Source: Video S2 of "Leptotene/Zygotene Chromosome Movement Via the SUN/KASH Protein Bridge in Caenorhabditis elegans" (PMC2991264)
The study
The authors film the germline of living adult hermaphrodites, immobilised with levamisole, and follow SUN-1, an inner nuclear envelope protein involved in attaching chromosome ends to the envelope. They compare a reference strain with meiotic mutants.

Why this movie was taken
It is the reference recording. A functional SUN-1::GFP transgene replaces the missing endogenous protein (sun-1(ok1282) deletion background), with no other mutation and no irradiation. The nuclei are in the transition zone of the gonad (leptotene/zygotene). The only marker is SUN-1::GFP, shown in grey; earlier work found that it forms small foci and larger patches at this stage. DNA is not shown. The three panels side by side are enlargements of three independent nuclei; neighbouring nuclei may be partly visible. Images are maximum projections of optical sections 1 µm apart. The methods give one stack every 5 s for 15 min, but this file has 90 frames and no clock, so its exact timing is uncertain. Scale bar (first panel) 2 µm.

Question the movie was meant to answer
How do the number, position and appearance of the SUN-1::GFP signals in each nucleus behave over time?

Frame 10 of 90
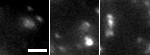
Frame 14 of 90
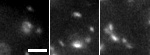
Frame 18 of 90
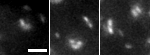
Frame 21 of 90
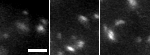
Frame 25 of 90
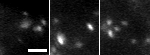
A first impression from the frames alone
Two large SUN-1 patches sweep around the nucleus in the same sense, then both reverse: possible slow nuclear rotation under the independent runs. Seen: taking an estimated nuclear centre, the upper body moves clockwise from near the top (frame 13) to the right side (frame 38). The bright mass moves clockwise from lower right (frame 10) through the bottom (14-21) to the left (25-46). Both then go back counter-clockwise. The body returns to the top by frame 59 and the mass to the lower right by frame 61. Between frames 46 and 49 both shift by roughly 35-45 degrees in the same sense. The notes treat each run as a separate pull and never test a shared angular component. Inference: part of the large displacement may be rotation of the whole nucleus or envelope, driven through the same bridge. It is not rigid, because the diffuse patch barely moves in frames 46-50, and in frames 62-69 the upper body moves while the others stay.

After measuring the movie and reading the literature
Two SUN-1 patches sweep, without proven nuclear rotation
In one worm germ-cell nucleus two large chromosome-anchoring patches travel long arcs along the nuclear edge and briefly move in the same sense, but they do so in only two of five consecutive stretches and nearby spots do not follow, so the movie gives no good evidence that the whole nucleus turns.

Chromosome ends in early meiotic worm nuclei are pulled along the nuclear envelope through SUN-1. Do two large SUN-1 patches in one nucleus move together because the nucleus turns? That cannot be tested directly: the movie has no pore, nucleolar or DNA marker, only projections, and the G311V movie yielded too few focus pairs to act as a control.

The patches do travel far. On a fitted circle the upper body goes from +59° in frame 13 to -13° in frame 38 and +48° in frame 50; the bright mass goes from -36° to about -170° by frames 45-46 and back to -105° by frame 52. In frames 46-49 both move counter-clockwise, by 46° and 33°, on opposite sides, so this is not stage drift.

A single joint sweep and reversal is not seen. The senses agree in 2 of 5 consecutive segments; the mass is nearly still in 25-38 and the two are opposed in 38-46 and 49-55. The turns are about eight frames apart. At 55-56 the bright peak is lost and a dimmer one appears 11 pixels away, so the mass's late return rests on an assumed identity.

A common rotation should correlate the angular steps. It does not: r = -0.06, 95% interval -0.36 to 0.25. Injected common rotation is found 91% of the time at 14° per frame but 21% at 7°. In the clearest shared episode an inner patch and a lower spot hardly move.

Several results point the other way. Raw angles correlate (r = 0.73, surrogate P 0.01-0.02), although smoothed trends do not pass (P 0.08-0.20). All three largest lag-3 intervals agree in sense, from two episodes. The automated test gives r = 0.18 in this nucleus, interval touching zero, and pooled 0.16 in spo-11, excluding zero. None of 8 nuclei is clearly positive alone, but that test is only moderately sensitive.

The best reading is independent runs along the rim with occasional coincidence or local coupling; the cause is untested. The source paper's Fig 1E appears to plot this nucleus, with arcs matching both patches, and calls the motion erratic and undirected. It mentions rotation only for chromatin in htp-1;syp-1(RNAi). Nuclear rotation with telomere movement is known in mouse. What is left is a possible slow rotation of a few degrees per frame in one nucleus, about 10%.

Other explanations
1. Slow non-rigid rotation under the runs, about 13%. For: same-sense swings in 2 of 5 segments, level r = 0.73, panel 2 automated r = 0.18. Against: 3 of 5 segments discordant, inner patch and lower spot hardly move in 46-50, step r = -0.06, smoothed-trend P 0.08-0.20. Not excluded below about 7°/frame.
2. Local mechanical coupling between the patches through tethered chromatin, about 15%. For: brief shared episodes with other spots unaffected; Fig 8D draws entangled chromosomes linking two aggregates. Against: only two episodes, no DNA marker. Untested.
3. Whole-sample rotation, drift or slice realignment (Methods), about 2%. Against: no common translation of steps (r = 0.20 in x, -0.03 in y); small spots hardly move while the patches shift.
4. Identity switch at 55-56: affects only the late return of the mass; the dim new peak plus residues suggest a split.

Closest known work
Nearest: PMC2991264 (source, opened): the same nucleus's tracks in Fig 1E, motion called erratic and undirected. What is left as new is only the test of a shared angular term, which came out negative to inconclusive.
PMC4263375 (opened at passages): mouse spermatocyte nuclear rotation follows telomere movement from leptotene/zygotene to pachytene, suppressed in bouquet stage; same idea, other organism, chromosome-axis markers.
PMC9140367 (review, opened at 'rotat'): rotations in mouse, zebrafish and Drosophila; no worm case in the passages returned.
PMC10337908 (opened at passages): mobile LINC patches in worm germline; nuclear rotation cited for mouse oocytes.
PMC9908027, PMC3649994 (opened, no nuclear rotation in passages found); PMC3591285, PMC6527391 (opened, no match for 'rotat').
PMC11252379 (abstract only): uncoordinated centromere movements in Arabidopsis. PMC3255982 requested but not open; PMC5920155 and PMC6823321 not opened, so worm literature was not exhausted.

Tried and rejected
Step correlations at lags 1 and 3 on four frame ranges; four shifted centres; translation test; level and smoothed-trend correlations against surrogates; injected common rotation; automated pair test in 8 nuclei with enough pairs (2 further G311V nuclei had too few). The pair test's injected control is only moderately sensitive (panel 2: r 0.32, 0.42, 0.45 at 5, 8, 12°/frame; S9 panel 2: 0.00, 0.15, 0.28), so its near-zero results are weak evidence. First run crashed, rerun in a check. G311V could not serve as negative control.

